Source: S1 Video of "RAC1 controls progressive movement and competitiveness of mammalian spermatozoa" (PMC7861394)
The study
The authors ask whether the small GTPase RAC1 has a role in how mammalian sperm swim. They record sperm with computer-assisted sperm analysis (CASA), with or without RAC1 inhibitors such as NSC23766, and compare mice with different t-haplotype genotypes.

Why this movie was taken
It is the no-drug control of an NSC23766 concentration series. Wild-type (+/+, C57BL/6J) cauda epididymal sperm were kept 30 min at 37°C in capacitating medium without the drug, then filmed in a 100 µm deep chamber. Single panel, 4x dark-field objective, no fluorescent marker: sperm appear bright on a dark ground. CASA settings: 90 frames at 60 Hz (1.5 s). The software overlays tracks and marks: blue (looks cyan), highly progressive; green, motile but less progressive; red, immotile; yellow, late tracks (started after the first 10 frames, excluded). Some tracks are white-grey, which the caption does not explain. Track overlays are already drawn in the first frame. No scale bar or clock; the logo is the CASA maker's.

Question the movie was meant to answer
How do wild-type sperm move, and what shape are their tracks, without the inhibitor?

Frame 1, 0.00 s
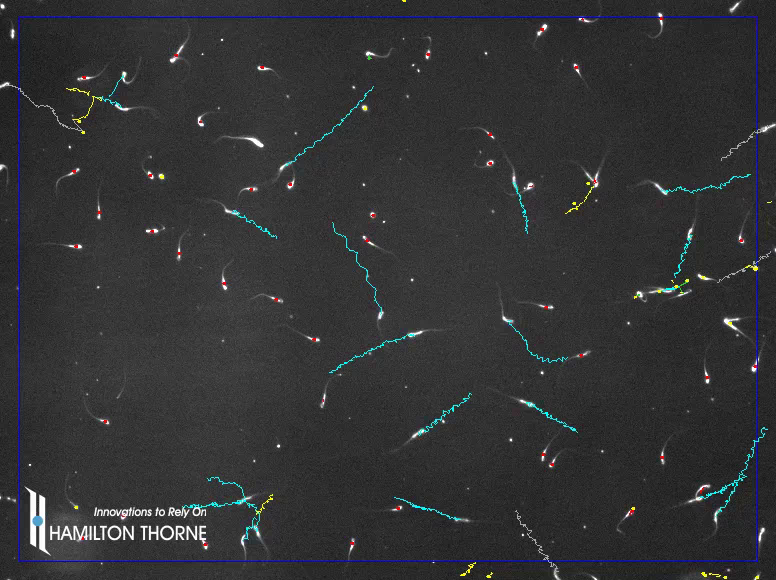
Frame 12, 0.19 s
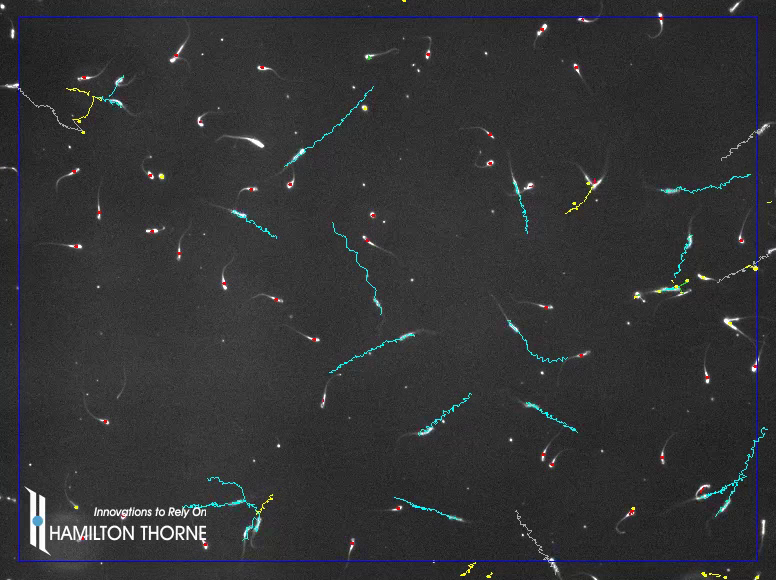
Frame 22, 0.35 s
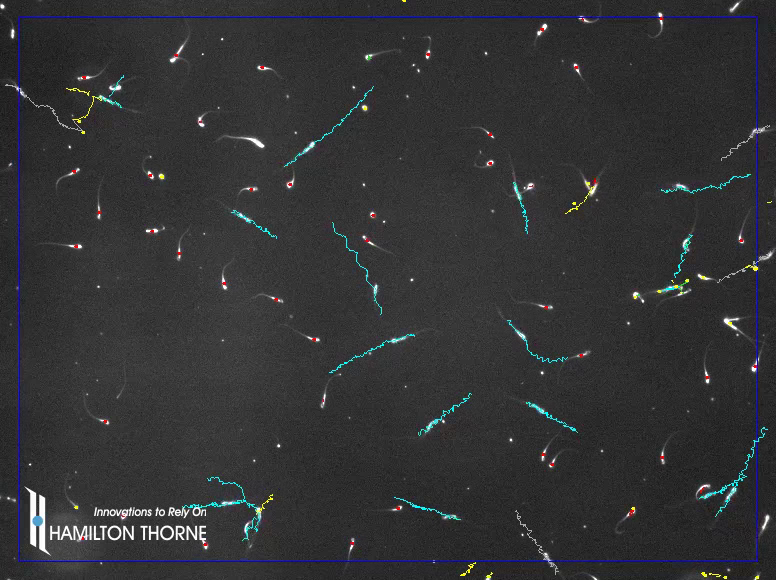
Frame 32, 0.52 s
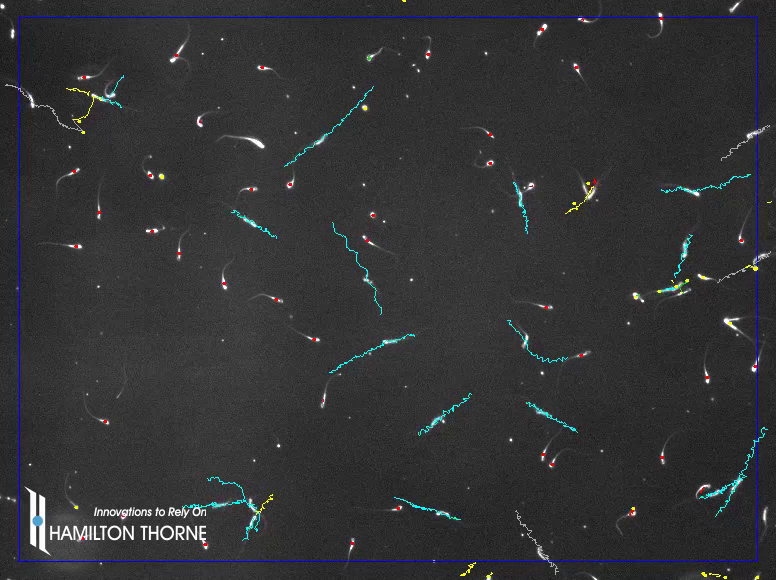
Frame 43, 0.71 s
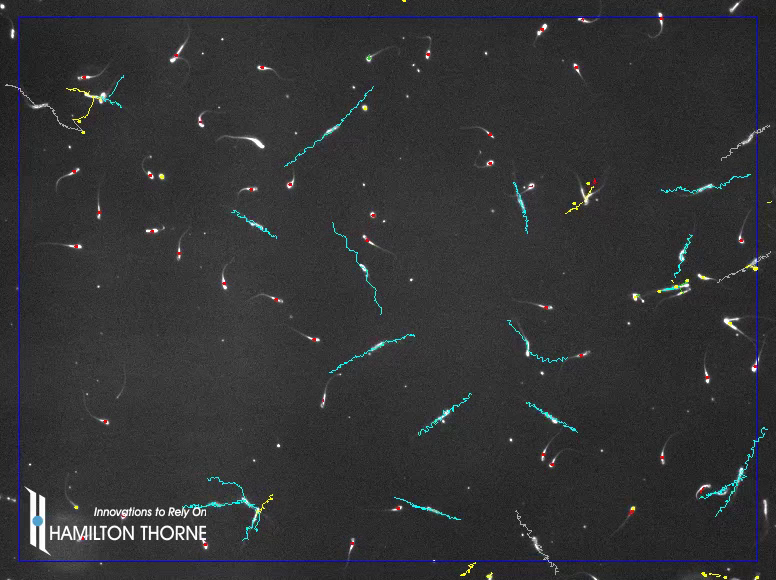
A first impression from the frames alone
Change of gait along with the change of course: head-swing teeth become larger and more regular after the sperm turns. Seen: the recorded track is finely serrated on the first arm and carries larger, regular teeth on the second. The head tilts strongly off line and realigns about every 0.1 s on that second arm (about 1.1 to 1.5 s), while net pace stays roughly the same. The notes describe the course change but not the matching rise in swing amplitude. Known from other mouse sperm: an asymmetric beat without rolling gives curved paths. Inference: the cell may switch within one recording from a rolling, self-correcting beat to a flatter, one-sided beat. If so, this untreated sperm spontaneously does briefly what the inhibited cells are reported to do persistently. Meeting the glass is an alternative.

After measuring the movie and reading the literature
One sperm's sideways swing grows during its turn
One untreated mouse sperm swam with an unusually small, irregular side-to-side swing and, partway through a turn, changed to a swing of ordinary size about ten times a second; no other untreated sperm counted did this when it turned.

In one of 23 untreated wild-type sperm, the side-to-side swing became larger and more regular during a turn. The change is real in the pixels but marginal as statistics (permutation p 0.05-0.06, uncorrected), and its cause cannot be tested here, because flicker at this magnification does not tell straight swimmers from circlers.

Following the cell instead of the drawn line, its sideways excursion was 0.61 px SD in frames 1-26, 0.59 in 27-53 and 1.06 in 54-90. A synthetic constant swing on the same path came back constant, and the front tip gave the same ordering. The late swing was also more regular, near 10 Hz. The head did not tilt more: 13 and 15 degrees on the two arms. Nor did the change match the turn exactly. The path reversed its curve near frame 37 and had turned back 36 degrees before the teeth grew.

Other cells change the meaning. The late arm is ordinary; the early arm is the odd one, at or below the fifth percentile of untreated windows. So the cell did not become drug-like after turning. The inhibitor lowers lateral displacement, from 10.2 to 8.0 um at 50 uM, and in the movies lateral SD falls from 0.92 to 0.81 (5 uM) and 0.73 (50 uM). Nineteen circling cells did not have larger teeth. Large teeth are therefore not the mark of a one-sided beat.

Nor do turns in general bring larger swings. Among 15 curvature reversals in 7 of the 23 untreated cells, none raised the swing by a log ratio of 0.4 or more, and the mean change was zero.

Between the arms the head stayed tilted some 21 degrees to one side with little swing; then the body stalled, the far tail flashed, the axis snapped round and the tilt changed sign. Mouse sperm are known to reverse their curve when they roll once, or after release from a brief attachment. A sparse roll is my best guess, at about one in three, with surface contact close behind. Against the roll, the curve reversed before the tilt did; tilt does not predict turn direction consistently (4 of 19 untreated windows, 62 of 85 at 50 uM); and large snaps occur in 18 of 23 cells.

The source paper reports swing size only per group. What is left is a single, measurable example of a known kind of behaviour; the suggested likeness to inhibited cells should be dropped.

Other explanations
1. Glass contact, brief tether or change of depth damps the swing until release (about 30%). For: slow, one-sided middle phase, stall at frames 48-52, then free beating; transient attachment is documented. Against: the cell advances at 0.94 px/frame net on the first arm. Depth not measured; untested.
2. Chance drift of swing size in a cell picked from many (about 20%). For: p 0.05-0.06 uncorrected; 0 of 15 untreated reversals show a rise of 0.4 or more; turning and swing size unrelated within untreated cells (r = -0.08). Against: largest change of 23 cells, plus three distinct tilt phases.
3. Reader's version: rolling beat, then flat one-sided non-rolling beat, as in inhibited cells (about 10%). For: the last arm turns one way with a regular beat. Against: 19 circlers at 50 uM have lateral SD 0.78, untreated straight cells 0.92; circlers' tilt is larger (median 22 deg); the late swing is ordinary (last 36-frame window 1.09, untreated median 1.01) and it is the FIRST arm (0.58-0.66) that lies at or below the untreated 5th percentile, 0.66; the drug lowers ALH.
4. Overlay quantisation or centroid artefact (about 5%): disfavoured by the synthetic control and tip measure.
5. Collision with the immotile sperm: reached only at frames 82-90, after the change.

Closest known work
PMC4354980 (Babcock et al. 2014; passages opened), the nearest. Same: mouse sperm spontaneously reverse path curvature within one recording; non-rolling cells circle, sparse rolling or release from transient attachment changes direction. Different: cheek orientation was resolved, and beat frequency was essentially unchanged across orientation changes. Left as new: only a rise in lateral swing size and regularity partway through a turn, in 1 of 23 cells.
PMC6736438 (abstract only): human sperm switch behaviour; about 90% show at least one transition without stimuli over 3-3.5 min. Other species and timescale.
PMC8387022 (abstract only): rolling lets bull sperm progress with an asymmetric beat.
PMC6023239 (abstract only): holography of mouse sperm rolling.
PMC7861394 (source; passages opened): group ALH and BCF only.

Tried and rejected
Brightness and width flicker as a rolling measure: does not separate straight cells from circlers. Head tilt as a marker of turn direction: inconsistent, 4 of 19 untreated, 62 of 85 in S4. Bright tail spots in other cells as a control for the flash: detector contaminated by neighbours and debris. Link between turning and swing size: none by window or by reversal event. S2 track k2 as a second case: tracking jump. Duplicate or spliced frames: none, frame differences 4.76-5.00. Collision with the immotile sperm: too late.

